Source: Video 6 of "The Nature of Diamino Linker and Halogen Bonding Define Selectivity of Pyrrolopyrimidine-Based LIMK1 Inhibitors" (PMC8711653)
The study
The authors make variants of a known pyrrolopyrimidine inhibitor of the LIM-domain kinases LIMK1 and LIMK2, which phosphorylate the actin regulator cofilin. They test the compounds in kinase assays, in a cell migration assay and by computer docking.

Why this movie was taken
It is one of a set of scratch assays. A confluent layer of C6 cells (a rat glioma line) in a 24-well plate is scratched through the middle to make an artificial wound, then filmed live. The set covers untreated cells and cells given compound 1, 22, 23, 24, 25 or 26 just before imaging; the file has no caption or label, so which condition this is remains unsure. Single panel, phase contrast, ×10 objective, no fluorescent marker; grey levels show cell outlines only. The methods state one image every 10 min for 24 h at 37°C and 5% CO2; no clock or scale bar is visible in the first and last frames, and the exact time span of this file is unsure.

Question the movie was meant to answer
How do the cells at the wound edges and the cell-free gap behave over time under this condition?

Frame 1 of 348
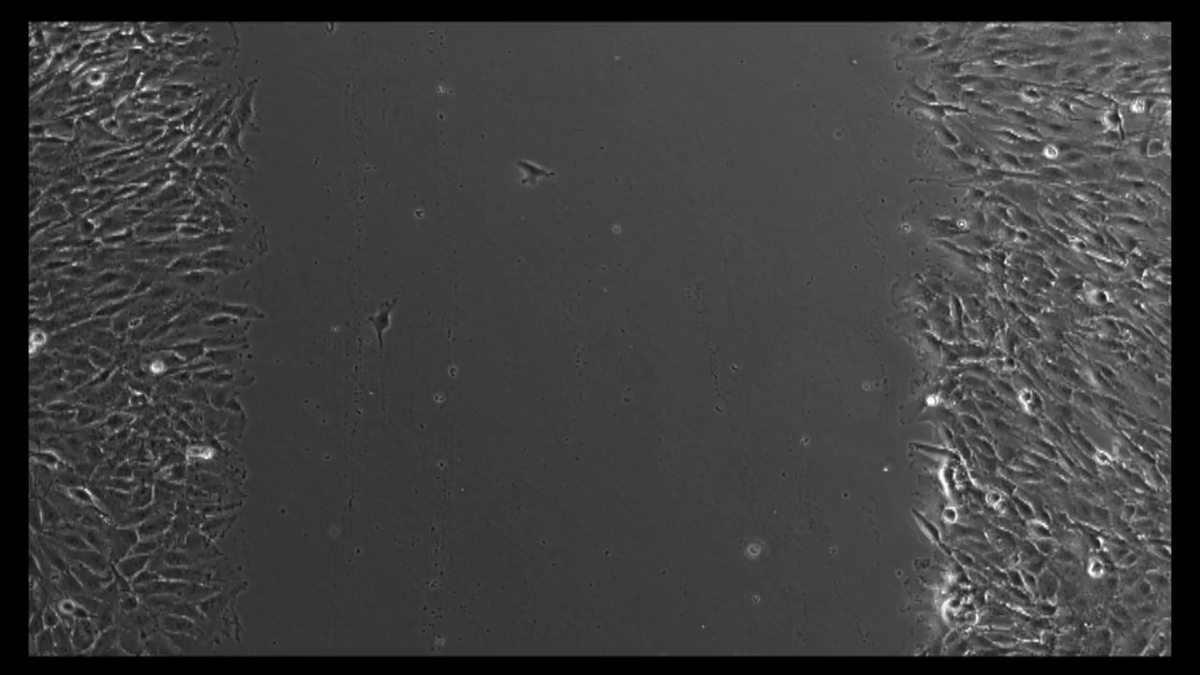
The C6 glioma cells form two confluent sheets facing each other across a scratch that has removed their neighbours and exposed bare substrate. Most are spindle-shaped and packed in loosely aligned streams. Glioma cells of this kind generally migrate as loosely attached individuals rather than as a tightly sealed epithelial sheet, so closure should depend on edge cells polarising, pushing out actin-driven protrusions, gripping the substrate and pulling their rear forward, with division perhaps adding cells over a day. LIMK1 and LIMK2 normally phosphorylate cofilin and so stop it severing actin filaments; an inhibitor should leave more cofilin active and disturb the cycle of filament assembly and turnover that protrusion needs. The assay asks whether the cells can still fill the gap, but whether these cells received a compound is unknown.

The wound looks recent: both margins are fairly straight, and the gap holds only two isolated attached cells, probably survivors of the scratch. A few edge cells already point slender processes into the space, though one frame cannot show that they are advancing. Bright, heaped cells along one margin were probably peeled back by the scratch. Scattered round, refractile cells within the sheets may be dividing or dying; phase contrast alone cannot decide here.

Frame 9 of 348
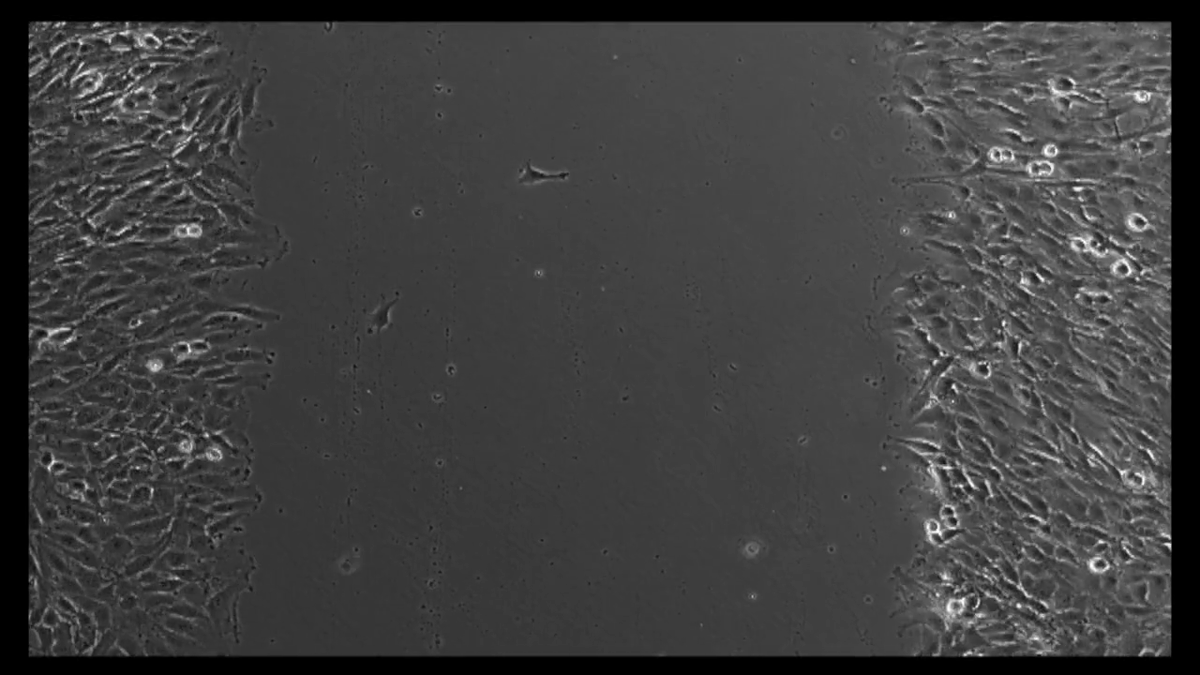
The edge cells have started to polarise and protrude into the wound. Both margins have crept forward by a small fraction of the gap and become ragged, as individual spindle cells extend slender processes ahead of their neighbours. Protrusion and attachment therefore work in this condition, though that does not exclude a LIMK inhibitor. One isolated survivor has stretched into a longer, two-ended shape with little net travel, so cells without neighbours can also remodel their cytoskeleton.

Many cells in both sheets are dividing. Several that had rounded up now appear as touching pairs, which fits cytokinesis, and one earlier pair behind the margin has dimmed and begun to flatten. This settles part of the earlier uncertainty: at least some of the refractile cells are mitotic rather than dying. Division adds cells, but these pairs lie mostly behind the front, so the early advance probably comes mainly from spreading and migration. The heap on the damaged margin has shrunk, probably by re-spreading, although some loss by detachment is possible.

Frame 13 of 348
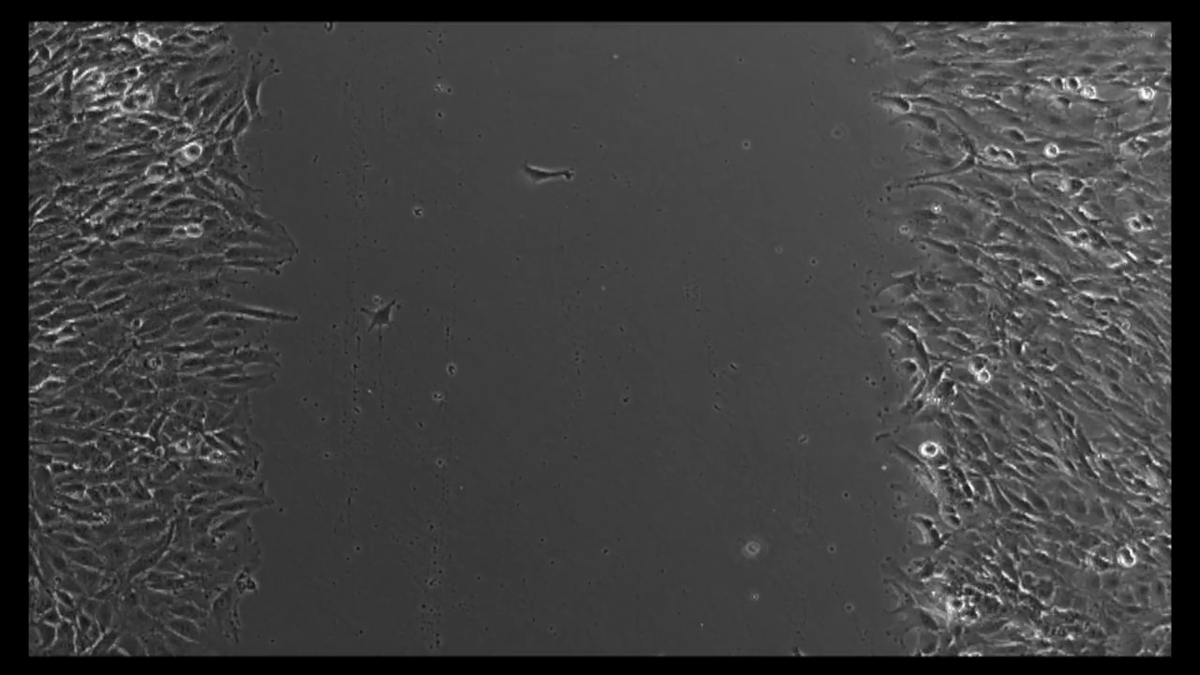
The edge cells keep advancing, while some divide at the front itself. On both margins, spindle cells push their tips a little further onto bare substrate, and one long, straight cell on the undamaged margin now leads its neighbours. Progress is still small and uneven, as expected when cells crawl semi-independently.

On the damaged margin, an edge cell withdraws its pointed process and becomes round and refractile, probably entering mitosis. Such a cell typically dismantles most of its adhesions and tightens its actin cortex, so it stops crawling. Just behind it, another rounded cell becomes a touching pair, consistent with cytokinesis, and nearby marginal pairs have dimmed and flattened. Division therefore also occurs at the edge, where it briefly removes a leader but can return two spreading cells.

The survivor nearer a margin changes from two-ended to star-shaped without clear travel, suggesting its protrusions compete without a stable front. In other cells LIMK1 activity rises in mitosis, yet continued division here cannot reveal the treatment.

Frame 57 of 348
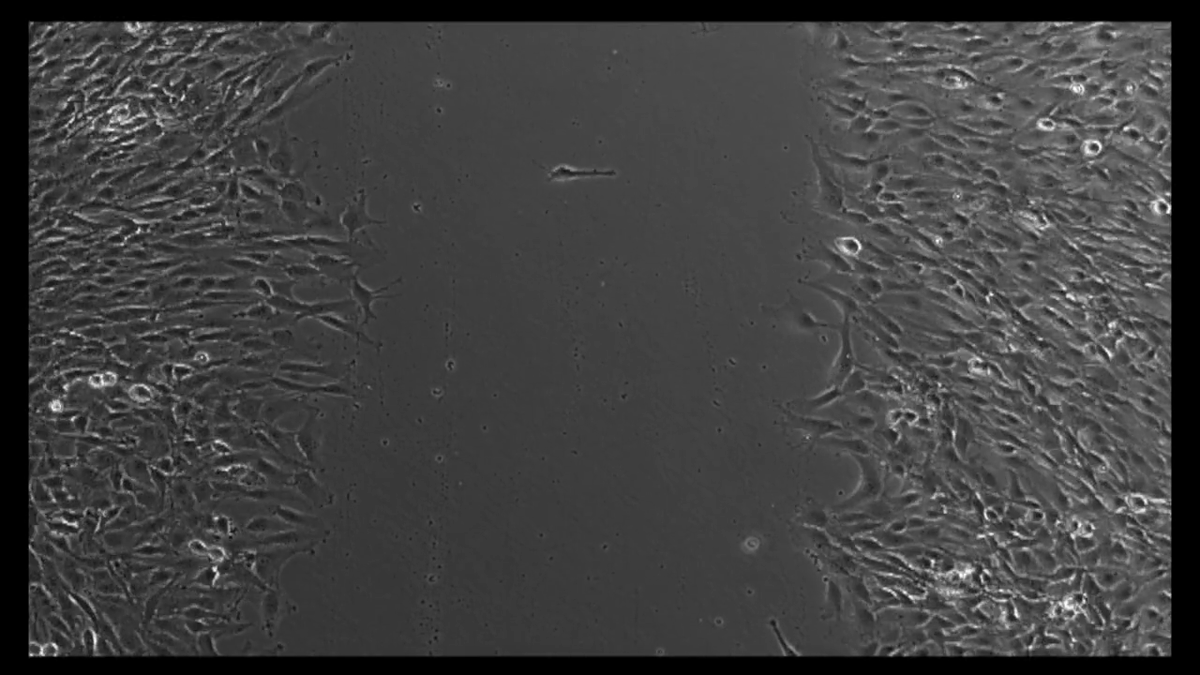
The two sheets are now migrating steadily, and together they have filled about a quarter of the original gap. On both margins, spindle cells crawl out in streams pointing across the wound, with followers closing up behind, so the advance involves rows of cells and not only stretched leaders. Probably free space in front biases protrusion forward while crowding limits it behind.

The front stays uneven. On the damaged margin, a broad crescent-shaped cell spans a concave bay while neighbours extend on either side, which suggests an edge under tension between two adhesion sites.

The rounded edge cell seen before split into two daughters that flattened, confirming mitosis. Divisions continue in both sheets and may help supply cells.

The survivor nearer a margin barely travelled; the advancing sheet reached it. The other elongated and shifted slightly, so isolated cells here are less directionally persistent than the fronts. Net migration clearly works, but without a control its speed cannot reveal LIMK inhibition.

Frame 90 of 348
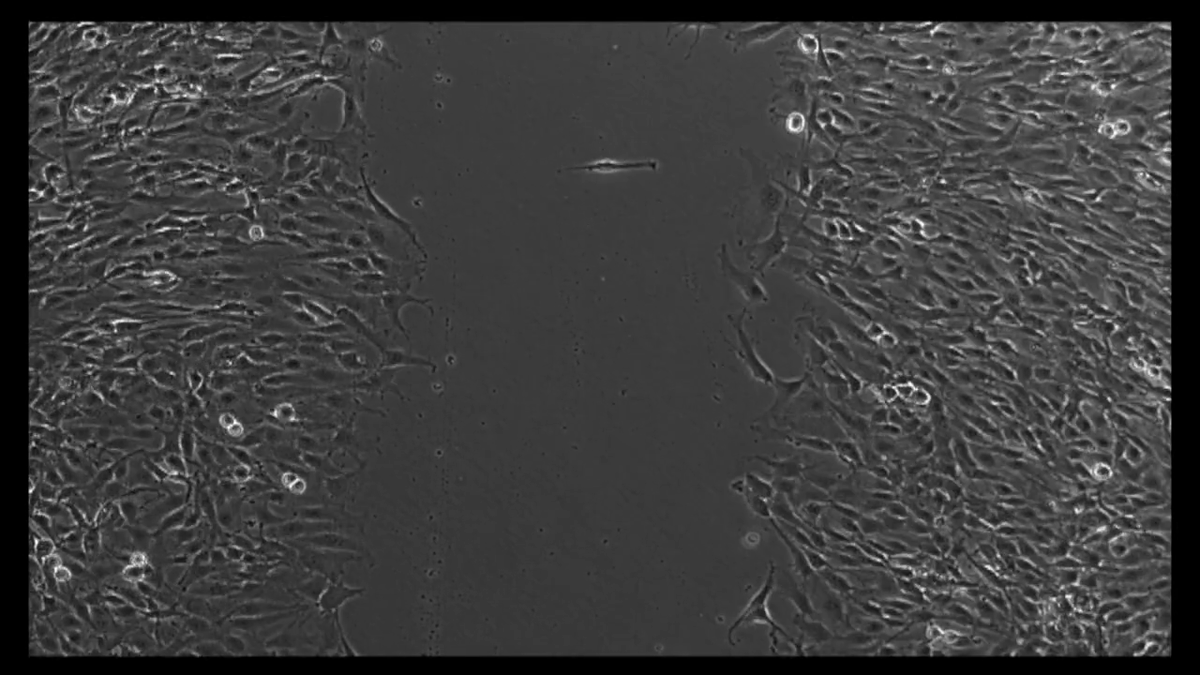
Both sheets keep crawling inward and have now filled roughly two-fifths of the original gap, with no obvious slowing. On the damaged margin, several flat or crescent-shaped cells work loose and move ahead of the sheet, leaving small openings behind them, which fits loosely attached glioma cells. The concave bay there has filled in, probably as neighbours crawled into it.

Division and migration share the front. The stretched cell bridging that margin drew its cytoplasm into a compact, refractile body, became a touching pair, then quickly flattened, so even an elongated, adherent edge cell can stop, divide and respread. Other rounded cells also became pairs and dimmed, though the cells advancing ahead of them show that proliferation alone is not closing the wound.

The remaining isolated cell crept along its long axis, its body moving between two processes. This weakens my earlier suggestion that it lacked persistence: it holds an axis, though it has no neighbours. Whether LIMK is inhibited remains undecidable.

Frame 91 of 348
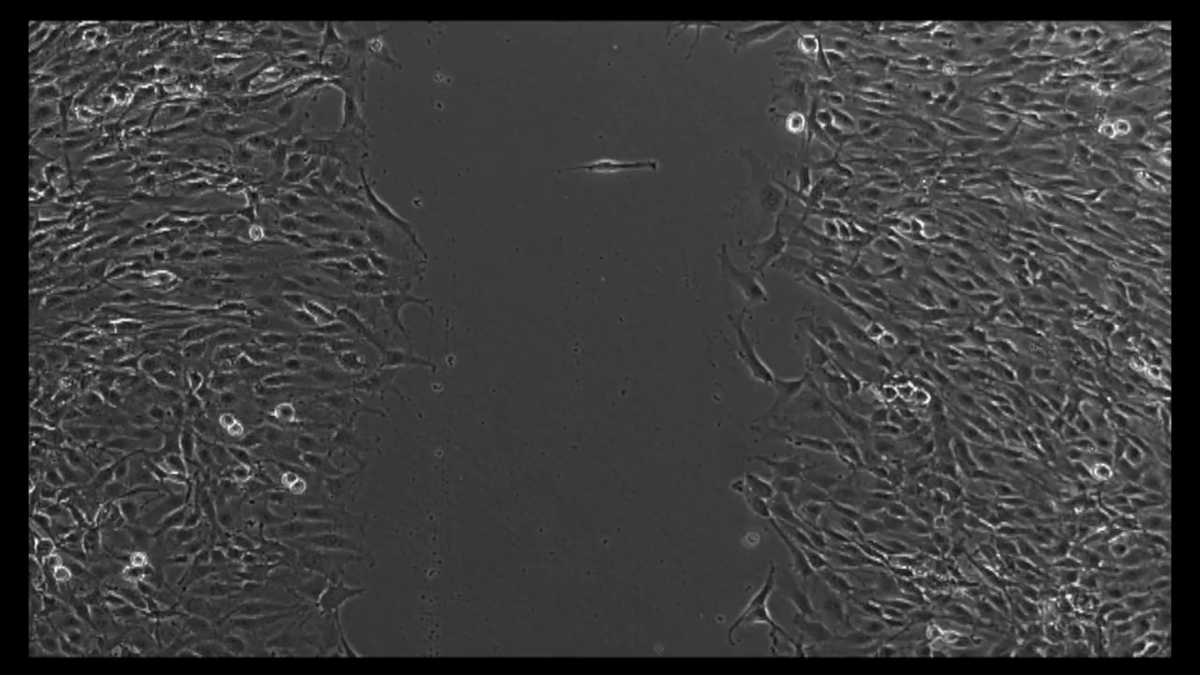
The culture is at the same moment as in the frame before, about 6 h into closure. The file shows each ten-minute image two or three times, and this is such a repeat, so the unchanged fronts, pairs and isolated cell say nothing about how fast the cells crawl, round up or respread.

The held image does fix the state of the system. Crescent-shaped leaders stand ahead of the damaged margin, the isolated cell lies two-ended between the sheets, and several touching pairs are still refractile behind the fronts, so their daughters have not yet rebuilt adhesions and flattened. Two cells at the damaged margin are round, probably in mitosis. Nothing here helps decide whether LIMK is inhibited.

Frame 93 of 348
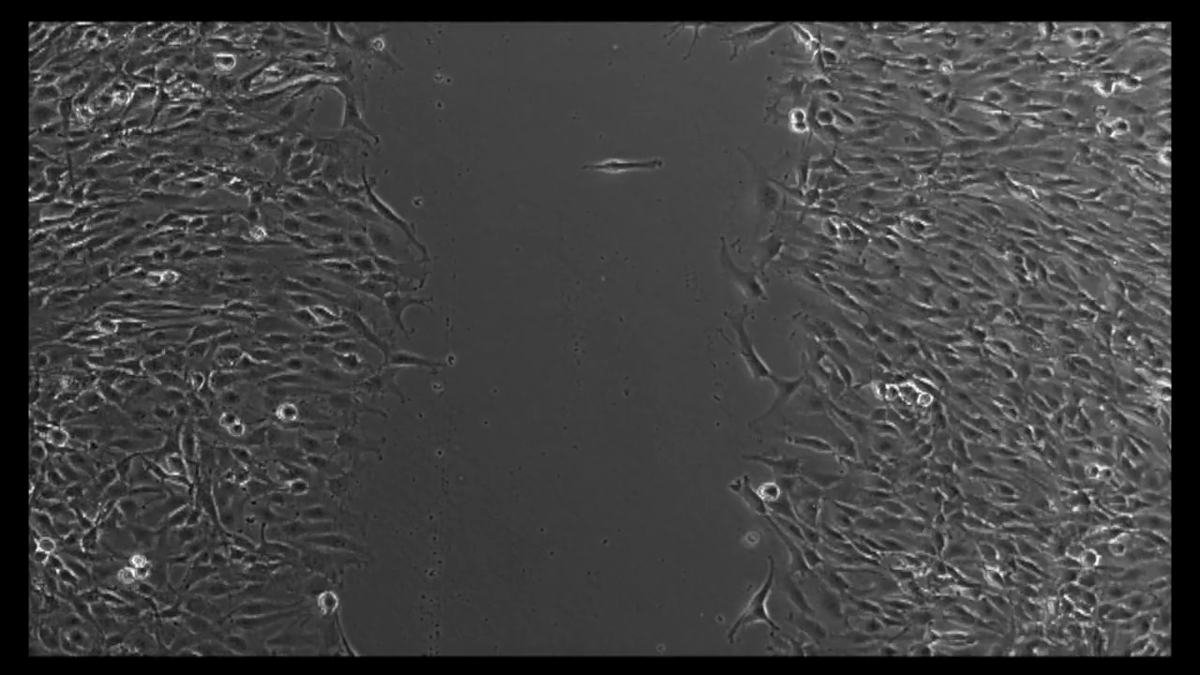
Cells pass through stages of mitosis within a single ten-minute imaging step, while the two fronts barely advance. On the damaged margin, a rounded cell near the edge has become a touching pair, consistent with cytokinesis. Deeper in that sheet, one pair has lost its refractile outline and blended among its neighbours, so its daughters have probably rebuilt adhesions and respread. Meanwhile, one edge cell on each margin has become round and refractile; the one on the opposite margin had been star-shaped and pulled in its arms, probably on entering mitosis.

One leader on that margin pushes its process slightly further out. The isolated cell retracts its longer process while its other tip edges forward, as in rear release during crawling.

Rounding, cytokinesis and the loss of refractility can therefore each show within about ten minutes. Closure is slower: at the average pace so far, about 7% of the original gap per hour, the sheets should cover only about 1% of it in this step, so nearly still fronts do not mean that migration has stopped.

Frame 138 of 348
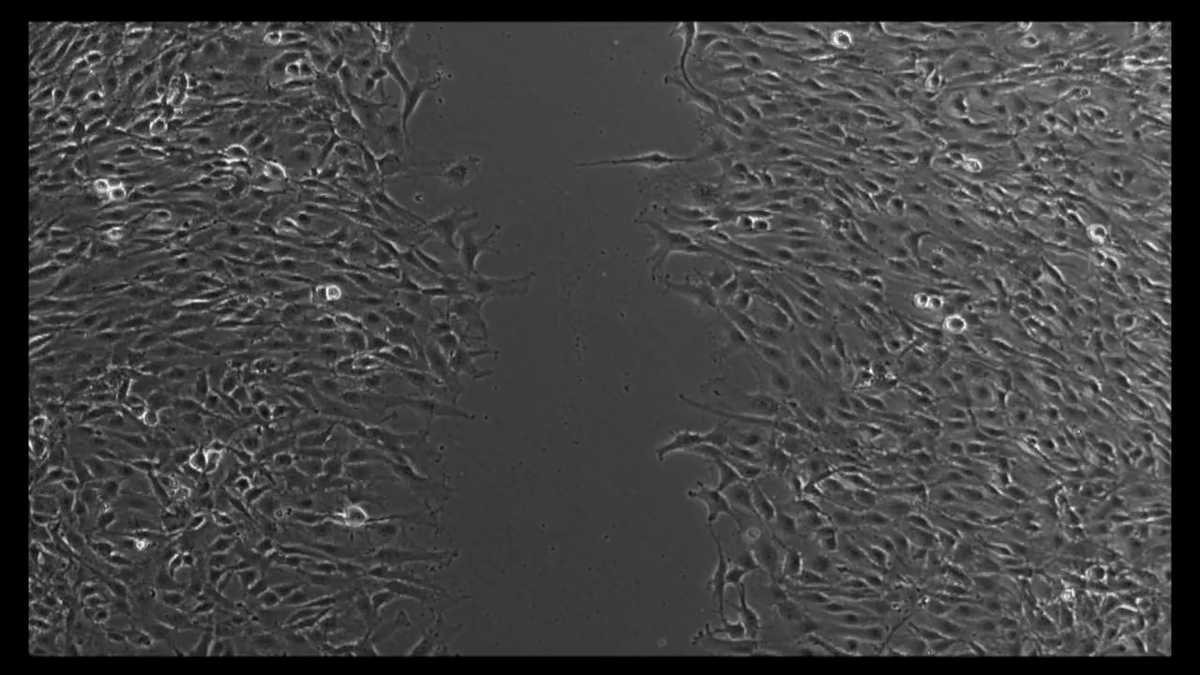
Both sheets keep crawling inward at a roughly steady rate and have now filled nearly two-thirds of the original gap. The crescent-shaped leaders on the damaged margin no longer stand apart: followers have closed the openings behind them, and new spindle and branched cells now lead. On the opposite margin, a fan-shaped cell has pushed ahead, trailing a thin process, so breaking away is not confined to the damaged side.

Mitosis interrupts leaders only briefly. The edge cells that had rounded respread, and others on the damaged margin became touching pairs and flattened again within a small part of this interval. Leadership therefore probably passes between cells, while streams behind, mostly aligned across the wound, keep supplying followers.

The isolated cell shortened, then re-extended, and its body shifted modestly toward the damaged margin, whose advance did much to bring its process to the sheet. Protrusion, adhesion turnover and division all persist, which cannot distinguish untreated cells from weak LIMK inhibition.

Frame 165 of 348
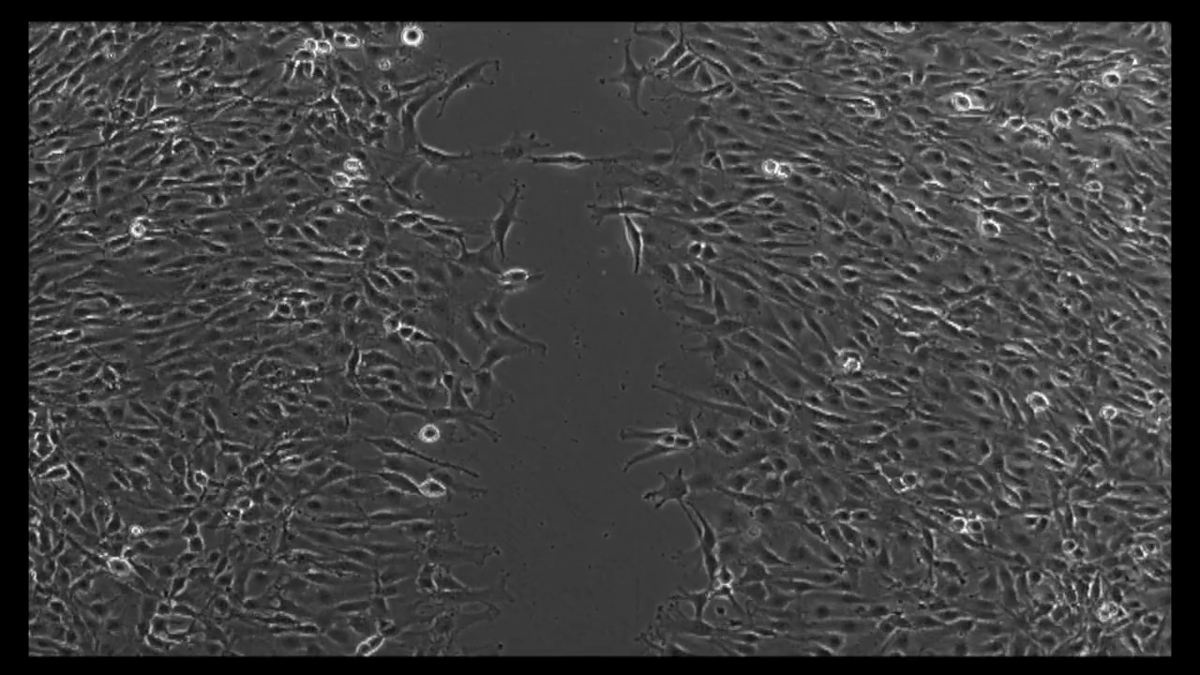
The wound gets its first cellular bridge while both sheets keep crawling, and about three-quarters of the original gap is now filled. The isolated cell reversed its earlier drift. Within about 20 min of its process reaching the damaged margin, its body began to crawl away along its axis, roughly four times faster than it had drifted before, trailing a thin process toward that sheet. Its leading tip now meets the fan-shaped cell from the opposite side, while a branched cell nearby still reaches toward them. Contact with the sheet may have redirected it, as in contact inhibition of locomotion, but phase contrast cannot show adhesion.

Leaders are not all aimed across the gap. On each margin, a spindle cell near the front has turned parallel to the edge, probably because its grip on neighbours is weak.

On the damaged margin, a leading cell rounded, divided, and its daughters are already extending processes. The long-tipped leader opposite has pulled in and become refractile, probably to divide. One small cell deep in that sheet stays refractile far longer than its dividing neighbours, so it may be arrested or dying. The treatment remains undecidable.

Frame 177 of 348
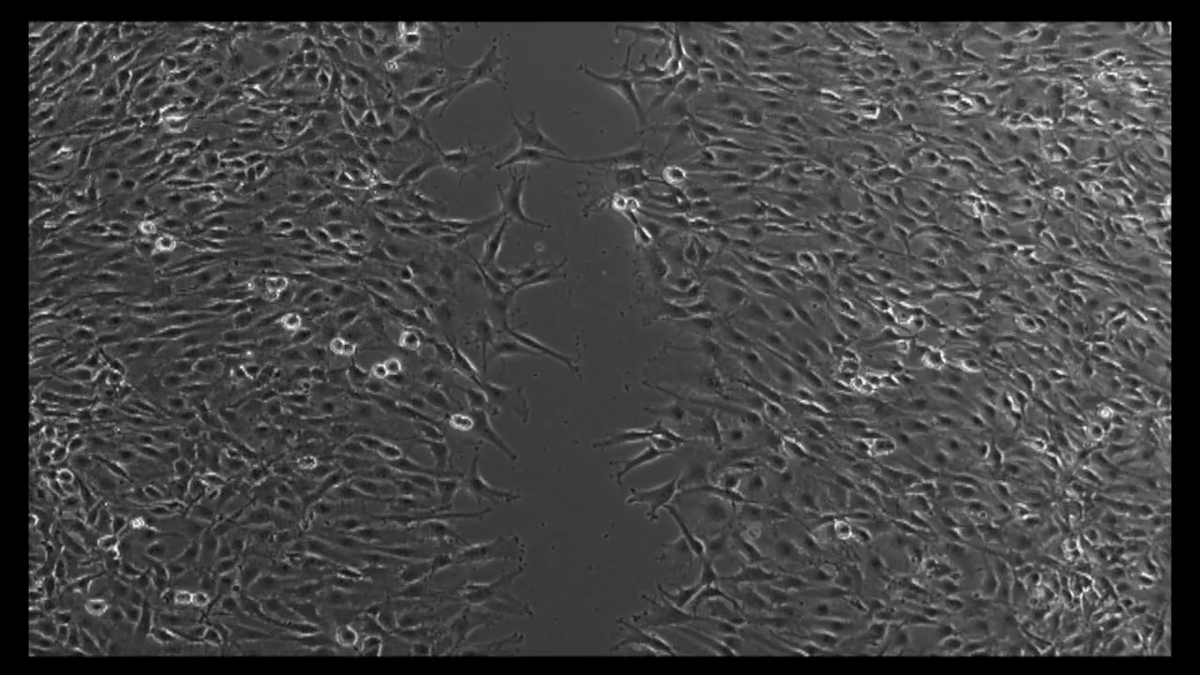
Both sheets keep crawling inward, filling roughly four-fifths of the gap, and leaders pass through mitosis without stopping closure. The refractile leader opposite the damaged margin became a touching pair, then flattened within about half an hour into branched cells reaching into the wound, confirming it was dividing. On the damaged margin, the spindle cell lying parallel to the edge rounded and divided; its neighbour followed, giving the refractile pair now beside it. The earlier daughters on that margin have lengthened their processes across the gap, so rebuilding adhesions and actin protrusions after cytokinesis quickly restores leadership.

The isolated cell moved further from the damaged margin and kept its two-ended, refractile shape as it slid along the lower edge of the fan-shaped cell. The fan-shaped cell is the one that spread arms and became star-shaped, and the two now overlap like one branched outline. This second contact neither turned nor stopped the isolated cell, unlike the first, so contact does not always redirect it.

Several cells deep in both sheets rounded, paired and flattened, while one small cell in each stayed refractile, more like a dying or poorly attached cell than a normal mitosis. The treatment remains undecidable.

